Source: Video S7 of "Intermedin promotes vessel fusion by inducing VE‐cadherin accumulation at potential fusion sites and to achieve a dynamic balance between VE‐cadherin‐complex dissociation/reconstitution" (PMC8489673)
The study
The authors use cultured human umbilical vein endothelial cells (HUVECs) to ask how the junction protein VE-cadherin (VEC) is carried inside the cell, and whether the small GTPases Rab4 and Rab11, linked to fast and slow membrane-protein recycling, take part.

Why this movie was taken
It belongs to a set comparing wild-type, constitutively active and dominant-negative Rabs. From the text and video order, this one most likely shows living HUVECs co-transfected with lentiviruses for mCherry-VEC (red) and eGFP-Rab4 S27N, the GDP-bound dominant-negative form (green). The caption does not name the construct, so Rab4 rather than Rab11 is inferred; intermedin treatment is not stated. Yellow means red and green overlap. Single panel, inverted confocal microscope, one image every 15 s; recordings in the study lasted 30-60 min. A printed arrow labelled "start at 0'0"" marks one spot at the start. No scale bar is visible in the frames supplied.

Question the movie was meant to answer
How do the VEC and Rab signals relate to each other, and how do the labelled vesicles behave over time with this form of the Rab?

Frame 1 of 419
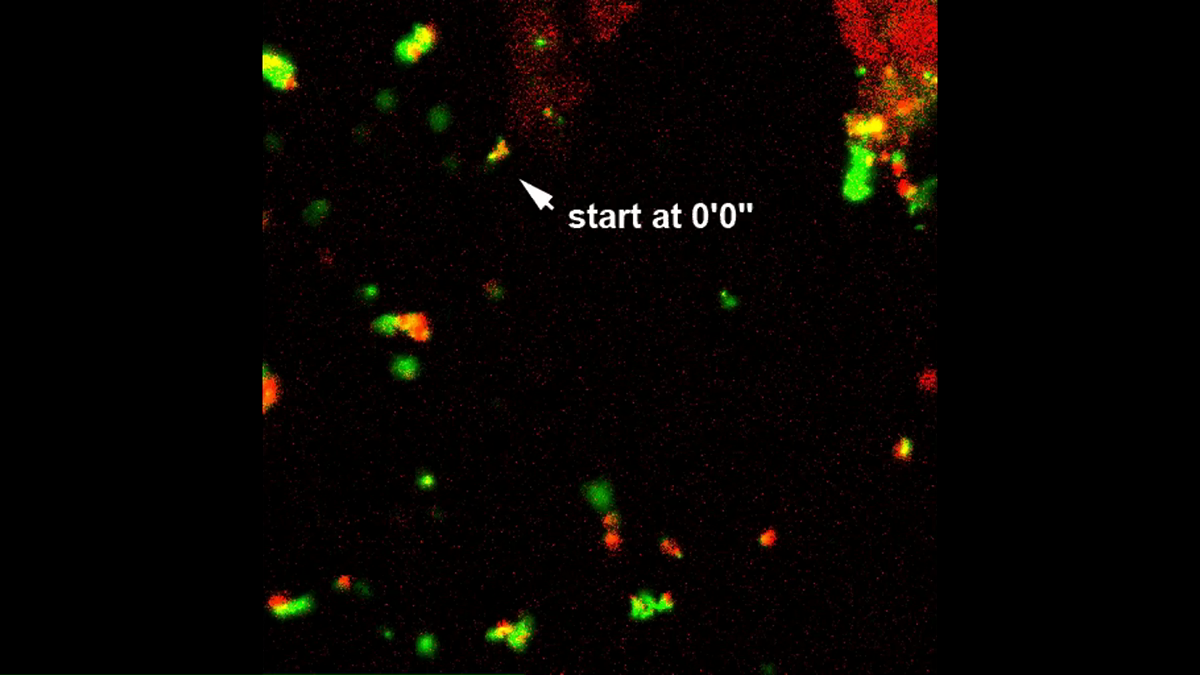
Endothelial cells hold together through VE-cadherin, and they control how much of it sits at junctions by internalising it into early endosomes, then either recycling it to the surface or sending it to lysosomes. In other cells, Rab4 in its GTP-bound form gathers effectors on early endosomes, helping form the tubules and carriers of fast recycling. The S27N form, probably the one here, stays GDP-bound and should interfere with that step, so the movie asks whether VEC still meets the Rab and whether its carriers still move, divide and deliver.

At the start, both proteins sit in scattered compact bodies. A few bodies carry overlapping VEC and Rab, including the small one near the arrow. Others hold the two side by side, as if in separate domains or in two docked vesicles, and some carry mainly one protein. Broad VEC signal at the upper edge is probably membrane or a VEC-rich part of a cell; no continuous junction is visible.

GDP-bound Rabs can be drawn off membranes into the cytosol, but in HUVECs a GDP-bound Rab4a mutant (S22N) gathered on a membrane compartment beside the nucleus, apart from the receptor VEGFR2 [PMC4092869]. Compact Rab bodies are therefore not surprising in themselves; their scatter and their overlap with cargo are more notable. They could be enlarged or clustered endosomes, lysosomal deposits or overexpression aggregates. Overlap in one frame cannot show shared transport; joint movement would be stronger evidence.

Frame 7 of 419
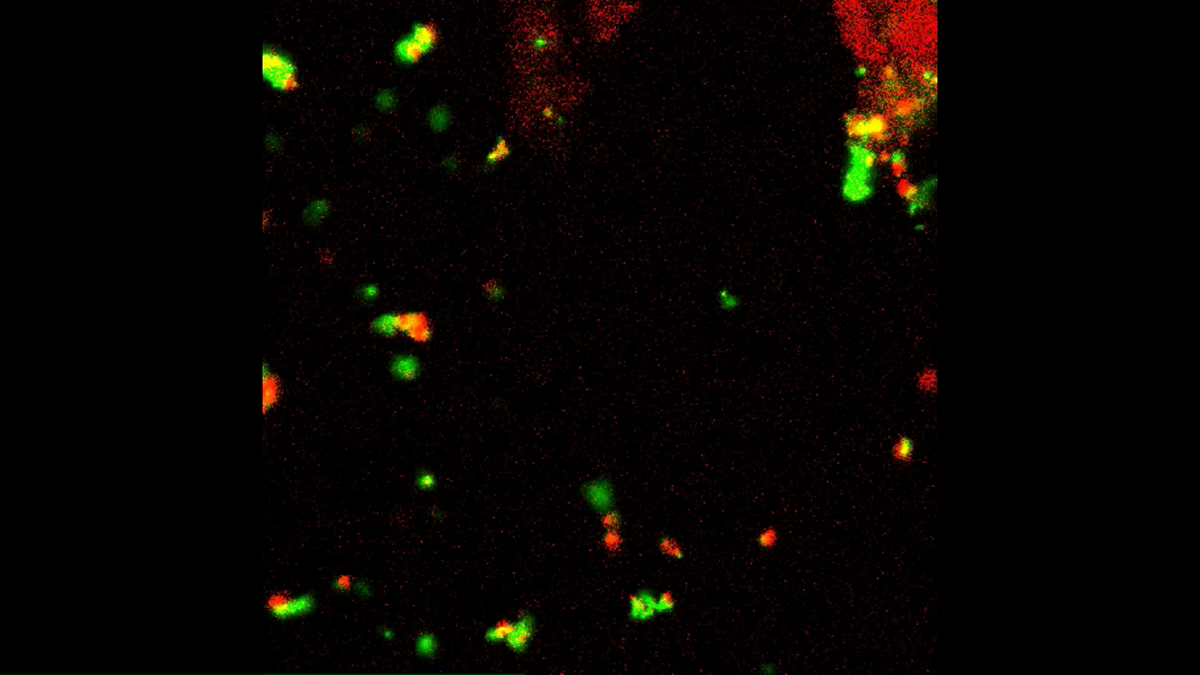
The endosome-like bodies show no detectable movement, fusion or division over this interval. The VEC–Rab body beside the starting mark keeps its position and its mix of signals. The paired bodies, with VEC and Rab side by side, neither merge nor separate, and the VEC-rich area at the upper edge sheds no visible carrier.

This stillness is not yet evidence that GDP-locked Rab has stalled VEC traffic. Even the fine background noise looks the same in both frames, so they probably show one acquired image held for several video frames, with little or no cell time between them. In other cells, early endosomes usually jiggle within seconds and make runs along microtubules, so bodies held in place across truly separate 15 s images would point to tethered, docked or aggregated compartments. For now, mobile endosomes and immobile deposits both remain possible.

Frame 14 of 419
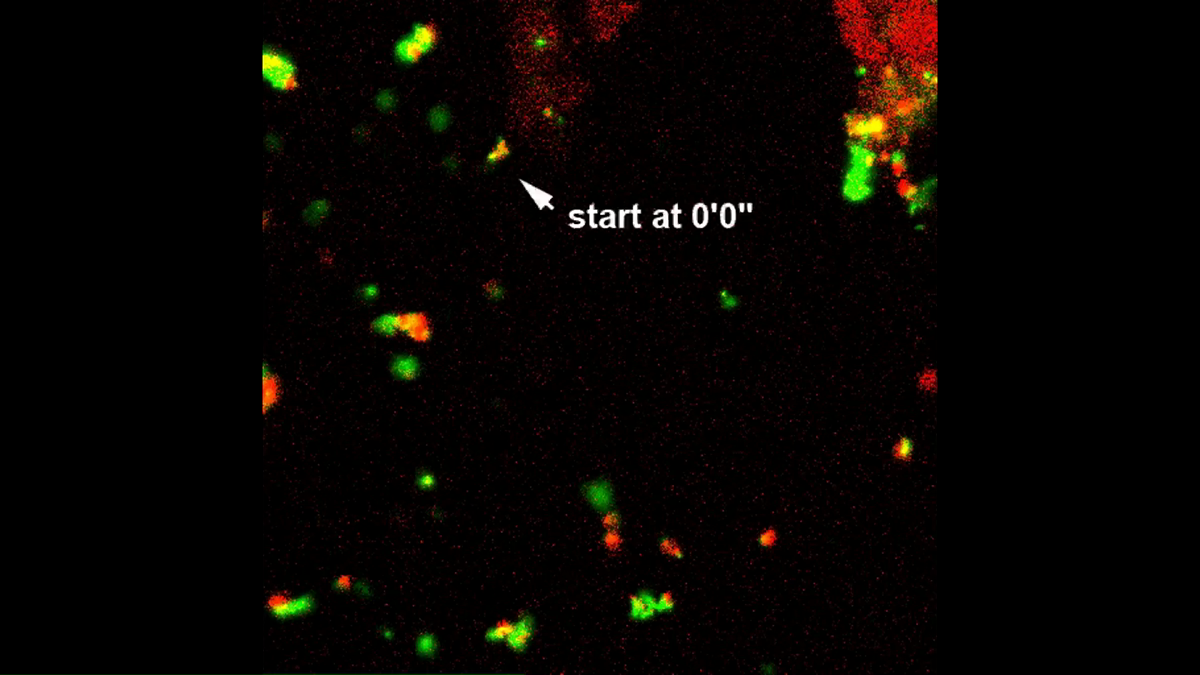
The cells have not visibly changed: every VEC and Rab body keeps its place, shape and mix of signals, and the only difference is that the "start at 0'0"" label has reappeared. That label supports the earlier suspicion that this is still the opening image held on screen, so the stillness says nothing yet about whether the GDP-locked Rab slows VEC traffic.

The label singles out one small, elongated body in which VEC and Rab overlap along most of its length, with relatively more Rab at the end away from the diffuse VEC area. It could be a single endosome with partly separate membrane domains, or two or three vesicles docked too closely to resolve. The authors probably marked it because it changes or travels later. If both proteins then move together, they probably share a carrier; if they part, sorting or undocking becomes more likely.

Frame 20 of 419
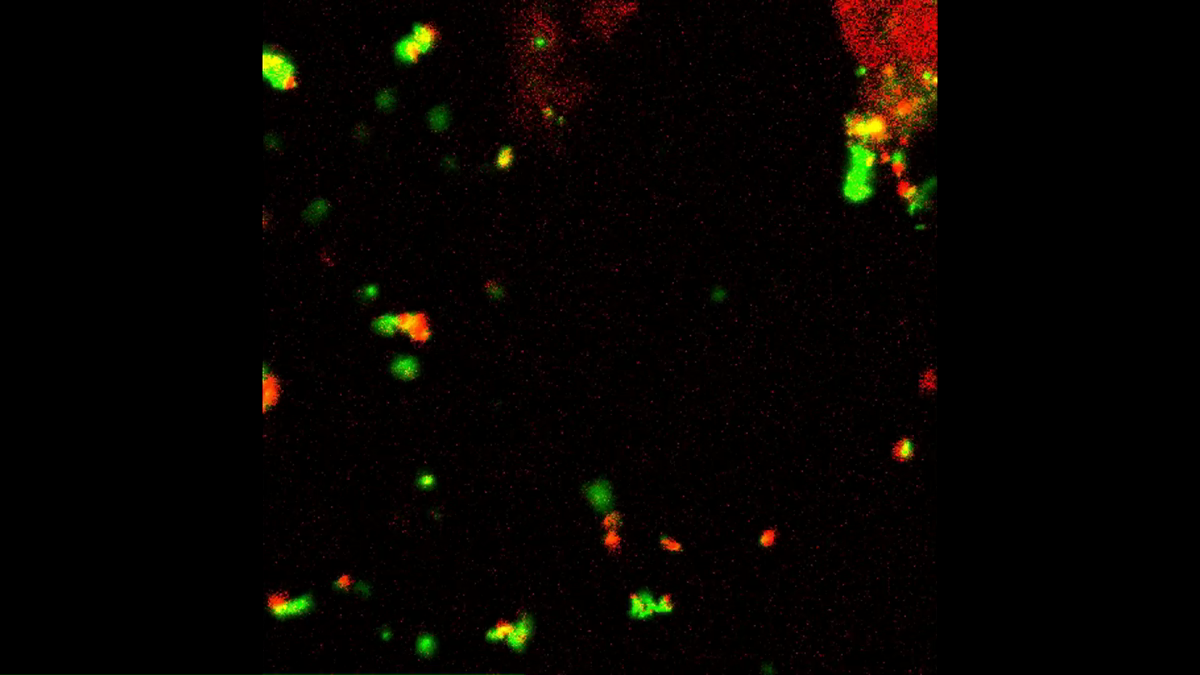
The smallest endosome-like bodies are now moving while the large ones stay put, so VEC-bearing bodies are not all rigidly fixed in the presence of the GDP-locked Rab. The background noise has also changed, so this is a newly acquired image, probably 15 s after the first.

The marked body shifts by less than its own length and changes from a ragged, elongated shape to a compact oval, with VEC and Rab overlapping almost throughout. Both signals move together, which favours one shared carrier or tightly docked vesicles. The rounding could be a tubular endosome retracting, docked vesicles stacking up, or simple rotation, so it does not show fusion.

A solitary Rab body also drifts slightly and loses its brighter spot, perhaps by leaving the focal plane, and a small VEC-rich body near the bottom turns slightly. The large paired bodies barely move, probably because they are tethered, crowded or aggregated. One step cannot tell confined jiggling from free diffusion or slow transport, so movement alone does not yet mean traffic.

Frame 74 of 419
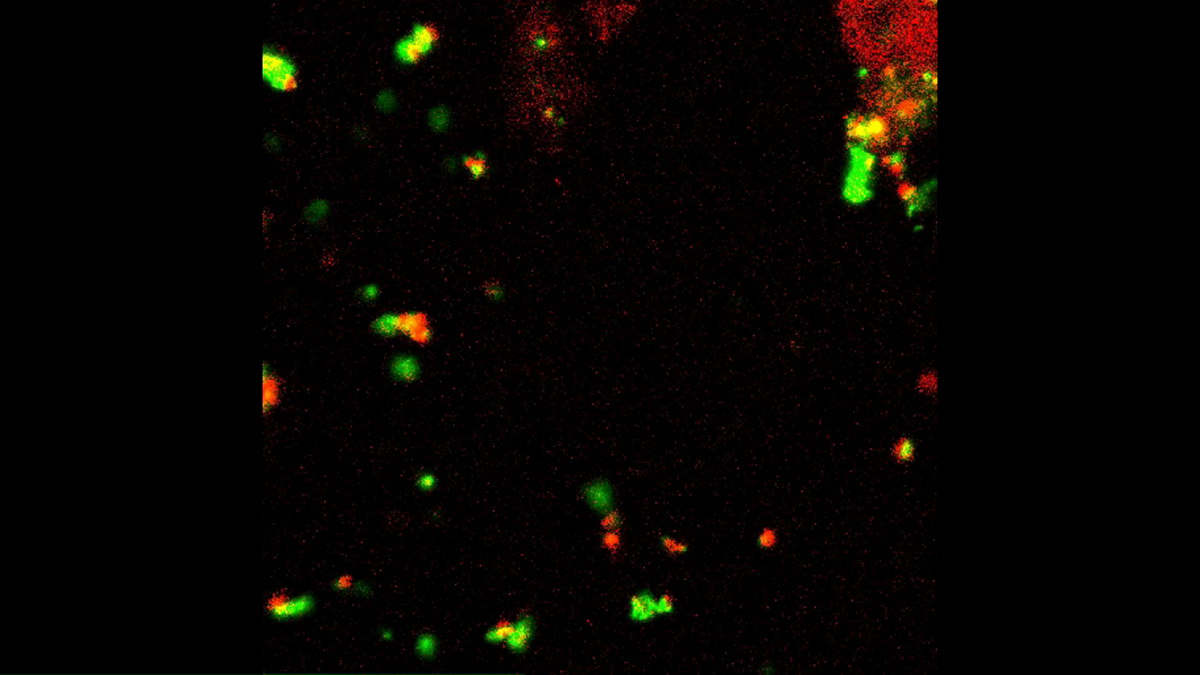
The marked VEC–Rab body travels as a unit, so under GDP-locked Rab the two proteins still share a moving structure. Early in the interval it shifts by roughly its own length and both signals dim, then recover together. It goes on wandering with unrelated changes of direction, some steps approaching its own length, and late on comes close beside a very faint, stationary Rab body. Its spread looks unrestrained rather than held about one point. That fits a loosely held or freely diffusing body, moving in depth as well, better than a firm tether or a sustained microtubule run.

On its return, VEC and Rab no longer overlap almost fully: VEC lies beside Rab-rich lobes whose arrangement keeps changing. That favours docked vesicles, or one endosome with separate domains, turning to show different faces. Real sorting remains possible, but neither protein leaves.

The solitary Rab body fluctuates in brightness, shows several lobes, drifts by more than its own width and then disappears. It drifts away from the marked body rather than with it, so one common flow is not moving both. Its earlier dimming and recovery suggest that it left the focal plane, rather than releasing its Rab or being degraded.

The large paired bodies stay in place with their VEC and Rab sides unchanged, now across truly separate images. They are probably anchored or aggregated, but without the wild-type Rab for comparison this cannot be attributed to the mutant.

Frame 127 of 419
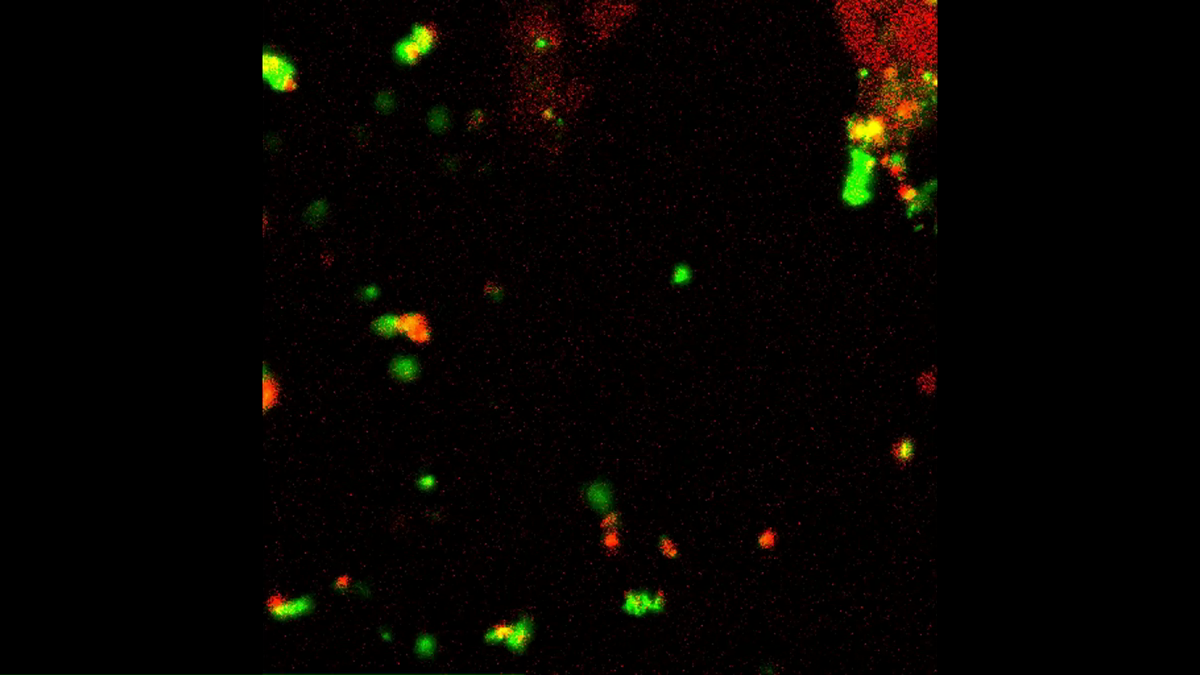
The marked VEC–Rab body keeps wandering, in depth as well as sideways, while most of its neighbours stay anchored. It leaves the side of a very faint, stationary Rab body and, over seven successive images, moves nearly two of its own lengths toward the upper edge and the diffuse VEC area, its lobes rearranging as it goes. VEC and Rab then fade together almost to nothing and weakly return together, and the body starts back. The one-way stretch could be weak motor pulling, but it is slow, short and then reversed, so a random walk explains it as well. The joint loss and recovery fits a linked structure crossing the focal plane better than sorting, degradation or delivery of VEC to a membrane.

A Rab body appears more than two of its own widths from where the solitary one was lost, brightens through a lobed stage, becomes compact with little VEC and then almost stops. It may be the same body returning to focus, but that jump is well beyond its earlier steps, so a different body drifting in is at least as likely. Its sudden stop suggests it caught on a surface.

Near the bottom, a VEC-rich body pivots and a large Rab cluster with VEC at its edge shifts and reshapes slightly. Without visible cell outlines, the mobile bodies could be vesicles in thin cytoplasm or floating debris.

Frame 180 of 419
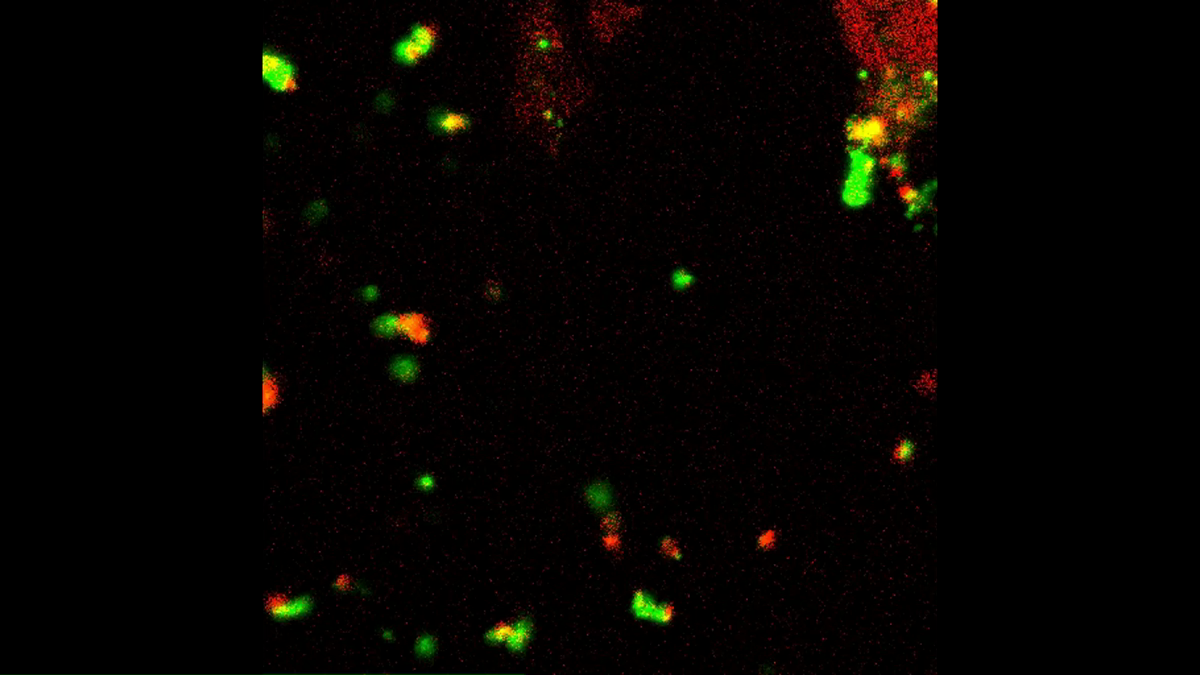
The marked VEC–Rab carrier meets a second stationary Rab body, brighter than the faint one it left earlier, and stays against it, so its wandering ends in apparent capture. VEC and Rab first brighten together, strengthening the case that their earlier loss was focal exit. In the next 15 s step the carrier moves about its own length to the Rab body's edge, and by the following image it lies against it and stays there, still pivoting slightly. The abrupt change from wandering to near-standstill on contact is the best evidence for a real attachment. VEC does not spread into the Rab body, and both parts remain distinguishable. This fits docking without visible fusion or content mixing, although one could simply lie above the other or both could stick to the same surface. In other cells, endosomes often dock before fusing; whether GDP-locked Rab blocks that later step is only a guess without the wild-type comparison.

Near the bottom, the large Rab cluster leaves its long-held near-horizontal pose. It rocks one way, then the other, and folds from a zigzag into a bent, compact form, keeping VEC at one end. It behaves like flexibly linked vesicles or a flexible aggregate. Most other large bodies stay anchored.

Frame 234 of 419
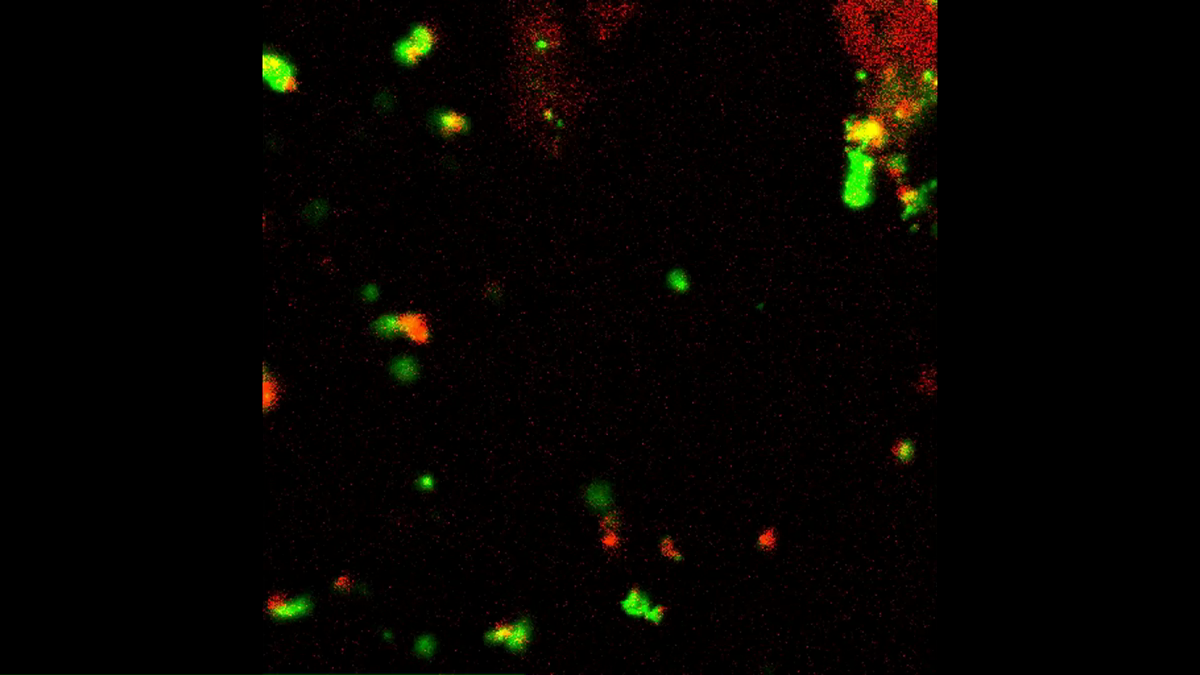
The marked VEC–Rab carrier stays docked against the stationary Rab body throughout, so the contact now looks like lasting tethering rather than a chance encounter. The carrier still pivots, changing between elongated and compact outlines, but VEC does not spread into its partner. Close contact without visible mixing again fits docking without fusion, although stacking in depth remains possible, and a GDP-locked Rab effect still cannot be inferred without the wild type.

Near the bottom, the Rab cluster opens from its bent form into knobbly lobes within the first few images, then swings and shifts slightly. A narrow waist separates a smaller lobe, yet the two stay joined and small VEC patches remain at the edges. This supports flexible linkage, and the waist is not evidence of fission.

The solitary Rab body drifts by less than its own width and rounds up, while the VEC–Rab pairs elsewhere keep their separate sides. Small, faint Rab bodies show briefly in the empty area beside it, in different places and gone between sightings, so some mobile Rab bodies probably still pass through the focal plane. What is attached mostly jiggles in place, with no visible delivery of VEC.

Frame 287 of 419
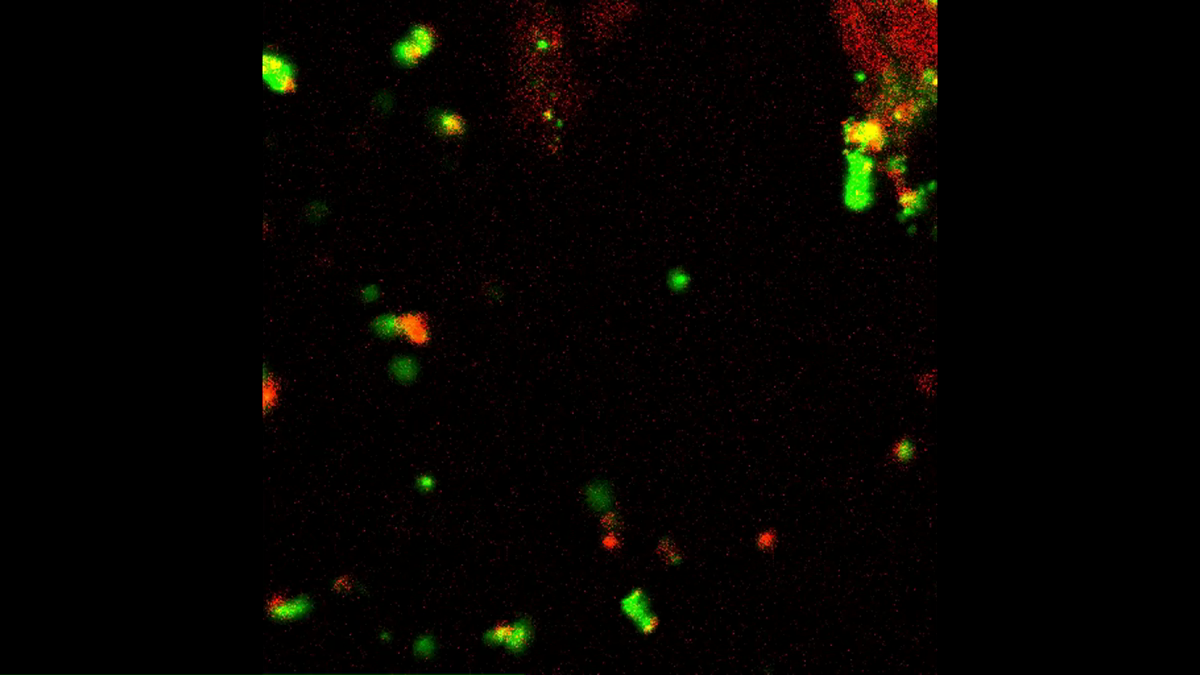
The marked VEC–Rab carrier stays held against its Rab partner while still turning, alternating between elongated and compact outlines. Its VEC remains on one side, so this prolongs the evidence for tethering without visible mixing, though two bodies stuck to the same surface would look similar.

Near the bottom, the Rab cluster closes its narrow waist early, briefly becomes lobed again late in the interval, then straightens into a compact rod with VEC still at one end. That reversal strengthens the view that the waist came from bending or rotation of linked parts rather than the start of fission.

The small VEC-rich body nearby repeatedly blurs and partly sharpens, keeping a little Rab at one end. This suggests movement in depth more than loss of VEC. The solitary Rab body also tumbles with almost no net travel.

The system thus keeps moving locally, but delivers no VEC visibly. Weak motor engagement is possible, yet passive jiggling of tethered aggregates would explain the same behaviour.

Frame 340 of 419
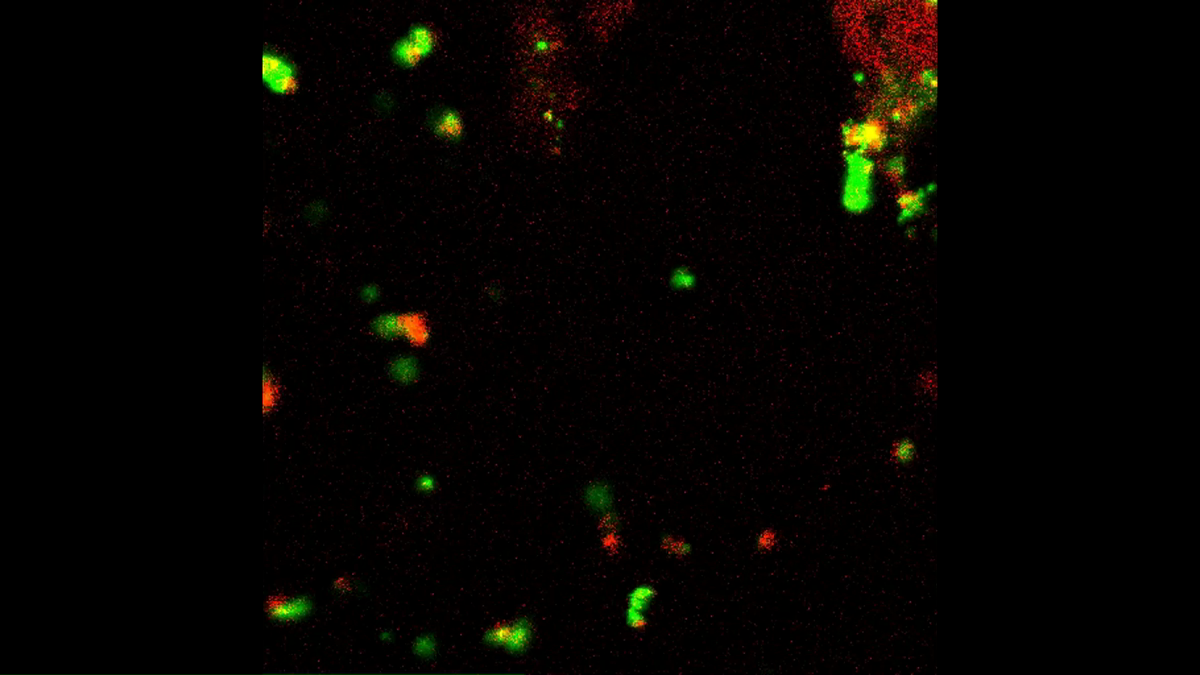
The marked VEC–Rab carrier settles more closely onto its Rab partner. At the start of the interval the pair changes from an elongated outline to a compact, nearly round one, VEC covers more of the Rab area, and from then on the pair no longer stretches out again. The carrier has probably turned or slid so that it lies over its partner; fusion would look similar, but VEC still sits off-centre and its centre comes no closer to that of the Rab in any clear step, so mixing is not shown.

Near the bottom, the Rab cluster swings through a wide arc of about 70 degrees, carrying its VEC-rich end from one side to the other, then partly swings back and bends into lobes again. VEC stays at that end throughout, which fits a stable domain or attached vesicle on a flexible assembly better than sorting or fission. The small VEC-rich body nearby also pivots, from steep to nearly flat, keeping its Rab at the same end, so the two proteins turn as one unit.

The solitary Rab body only tumbles and drifts. A tiny VEC speck appears in the last image alone, too briefly to call a released carrier. Rotation without sustained travel is probably passive motion on a tether, though weak motor pulling remains possible.

